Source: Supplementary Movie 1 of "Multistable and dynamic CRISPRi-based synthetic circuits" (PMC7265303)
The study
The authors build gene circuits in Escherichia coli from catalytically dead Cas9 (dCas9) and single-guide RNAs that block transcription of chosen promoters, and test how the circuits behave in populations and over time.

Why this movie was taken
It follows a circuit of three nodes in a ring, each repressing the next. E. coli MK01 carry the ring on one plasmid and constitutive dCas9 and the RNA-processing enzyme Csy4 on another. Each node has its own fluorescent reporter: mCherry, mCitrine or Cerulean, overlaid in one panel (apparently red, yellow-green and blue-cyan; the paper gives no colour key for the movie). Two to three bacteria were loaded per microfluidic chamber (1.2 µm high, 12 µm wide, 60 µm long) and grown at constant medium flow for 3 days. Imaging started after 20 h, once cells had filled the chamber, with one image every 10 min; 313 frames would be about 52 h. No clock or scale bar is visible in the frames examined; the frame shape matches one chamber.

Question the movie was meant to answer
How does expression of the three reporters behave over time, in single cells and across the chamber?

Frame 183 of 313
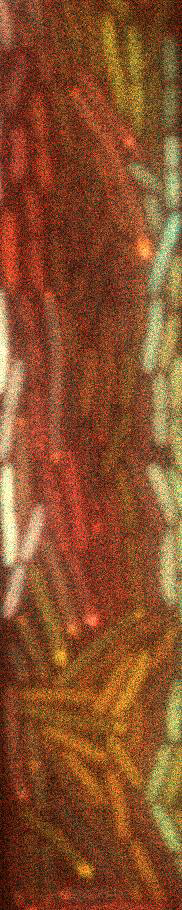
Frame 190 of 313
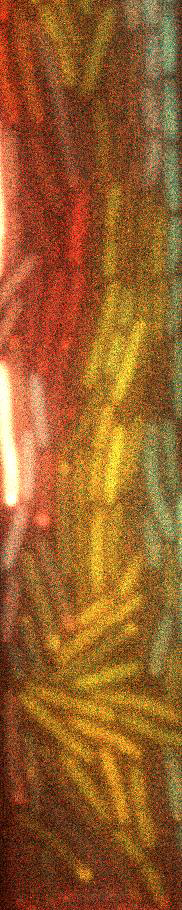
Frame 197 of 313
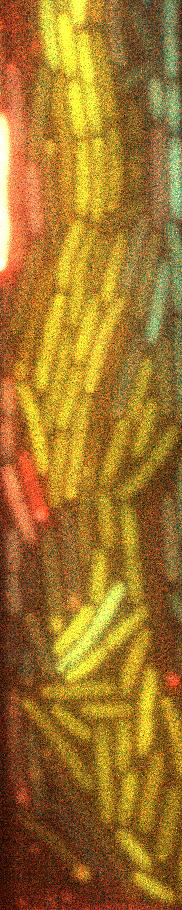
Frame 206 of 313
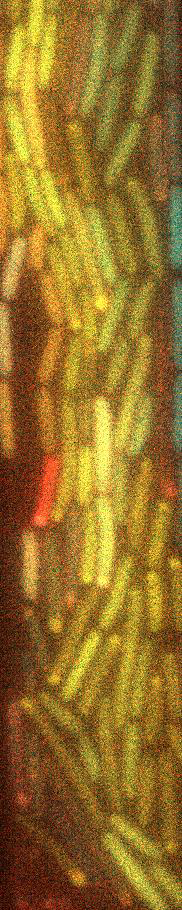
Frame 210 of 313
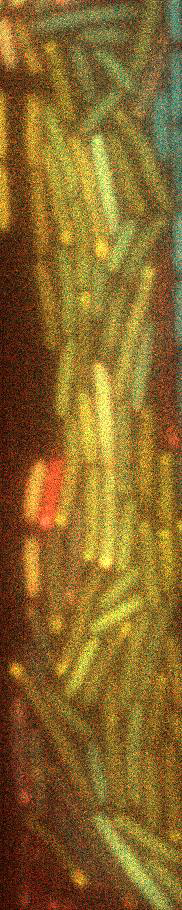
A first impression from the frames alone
A lineage becomes nearly white and saturating, as if all three nodes are expressed at once. Seen: a file that kept mCitrine and Cerulean turns nearly white by frames 179-183. At least one cell saturates at frames 188-197, and it is pushed out by about frame 206. It is far brighter than a normal handover cell and hardly lengthens late on, while relatives stay pink or peach. Established: a working repression ring should not hold all three reporters at maximum. Inference: repression may have failed in this lineage through loss or inactivation of dCas9, Csy4 or guide processing, or through a jump in reporter-plasmid copy number. The plain alternative is stalled growth that lets each reporter pile up in turn. The pink relatives that later turned orange and mCitrine suggest any failure was confined to a few cells or was reversible.

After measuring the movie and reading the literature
White cells: two reporters shown, third unproven
In bacteria carrying a three-colour genetic clock, two related cells made more blue and red reporter together and stopped dividing, which looks white on screen, but whether the yellow reporter also rose strongly cannot be read because the display is clipped.

The decisive test, unclipped mCitrine in the white cells, cannot be run on this movie. What can be read supports two reporters rising together, not all three at maximum.

A bright cyan-green cell reaches the left wall at frames 161-164 and founds a file. Around frame 182 two descendants, R and P, apparently cousins, whiten; the sister of each stays dimmer and turns pink. R grows from 61 px at frame 179 to about 158 px by 194 without dividing, then stops lengthening, and leaves at frame 200. No display jump is seen.

The paper paints Cerulean cyan and mCitrine yellow, so Cerulean plus mCherry alone looks white. After removing Cerulean's share of green, the mCitrine index before heavy clipping is at most 16 in R and 12 in P. Ordinary handover cells have a median of 2 (range -9 to 27) and yellow-phase cells 99. Thus 0 of 2 cells reach yellow-phase level by frame 184. Later frames cannot be read.

Two results cut against a strict two-reporter reading. R's index creeps up 11-21 units from 179 to 184 under all five fits. And a similar cell at frames 282-286 carries mCitrine (index 54-65) along with rising Cerulean and mCherry.

In the ring, Cerulean should fade as mCherry rises. In R it instead gains 4.8-fold in content over frames 179-193 and in P about 2.4-fold over 180-188, while the one measured daughter of R's sister loses it. R's net gain per length rises from 0.81 to 2.68 while it still doubles in about 61 min. So stalled growth does not start the brightening in R; P lacks a baseline. Red bleed is not the source: a saturated red filament loses blue and later divides. That filament also shows that long cells can hand over normally.

What raised net output is untested. More circuit-plasmid copies, with dCas9 on another plasmid, weaker degradation of the tagged reporters, or partial loss of repression all remain.

Fig. 5, Supplementary Fig. 6 and the passages I read report chamber behaviour and population averages and do not mention these cells. Strong amplitude differences within oscillator lineages are known (PMC4692282). What is left is a modest case: two arrested cousins holding two successive reporters of a CRISPRi ring.

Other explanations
1. Derepression of all three nodes (dCas9, Csy4 or guide processing lost), about 15%. For: two reporters rise together, index creeps up in R, and the cell at frames 282-286 carries all three. Against: index far below yellow phase in R and P before clipping. Untested after frame 184.

2. Stalled growth alone, about 15%. For: division stops, lengthening ends by 194. Against: no dilution and no synthesis would leave Cerulean at 120 at frame 183, observed 169, with growth still about 61 min doubling (R only). It can add to the late plateau.

Possible upstream causes, all untested and not exclusive of the above:
3. Circuit-plasmid copy jump, about 30%. All nodes sit on one ColA plasmid, dCas9/Csy4 on a CloDF13 plasmid; dCas9 competition is known (PMC7966764). The first reader named this.
4. Less reporter degradation, about 25%. All three reporters carry degradation tags.
5. General stress or autofluorescence, about 10%. The cell ends arrested but lengthens while brightening.

6. Display artefact, under 5% for the brightening; the white colour itself depends on clipping.

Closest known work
Nearest: PMC4692282 (opened by passages). E. coli oscillator with lineage tracking; amplitude varies between cells (CV 0.47, period 0.11), sisters part after division, and the model needs cell-specific parameters that may stand for plasmid copy number, production or degradation enzymes. Same: amplitude outliers and parting sisters. Left as new: the same kind of outlier in a three-reporter CRISPRi ring, with two successive reporters rising together in 2 cells that stop dividing.
- PMC7265303 (source, opened by passages): same movie, population oscillation only.
- PMC7966764 (opened by passages): dCas9 competition in plasmid CRISPRi circuits; no lineages in the passages read.
- PMC10960800 (opened by passages): plasmid copy variation, fluorescence and drug-induced filaments; no oscillator.
- PMC10656556 (opened by passages): pneumococcal three-reporter CRISPRi ring in single mother cells, on the chromosome; nothing on such cells in passages read.
- PMC9382460 (search opening only): degradation bottlenecks in oscillators.
- PMC10853785 (search opening only): growth feedback on circuits.

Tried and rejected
- Display gain jump: corner and debris steady.
- Bleed from saturated red: red filament loses blue. Bleed from yellow: slope about 0.18 in yellow cells; too small before clipping, not excluded if true mCitrine is far above the clip.
- Halo to recover clipped channels: contaminated by neighbours and the yellow phase; weak support at 184-187 only.
- Unmixing after frame 185: index falls to -43 because green is clipped; discarded.
- Census of long cells: up to 130 px the red excess is only 0-4 units; the longest class (32 detections) mixes merged neighbours and repeats, so not used.
- Automatic lineage masks merged neighbours; lengths set by hand from masks and strips.
- Pole-age pattern: two cells only, no claim.

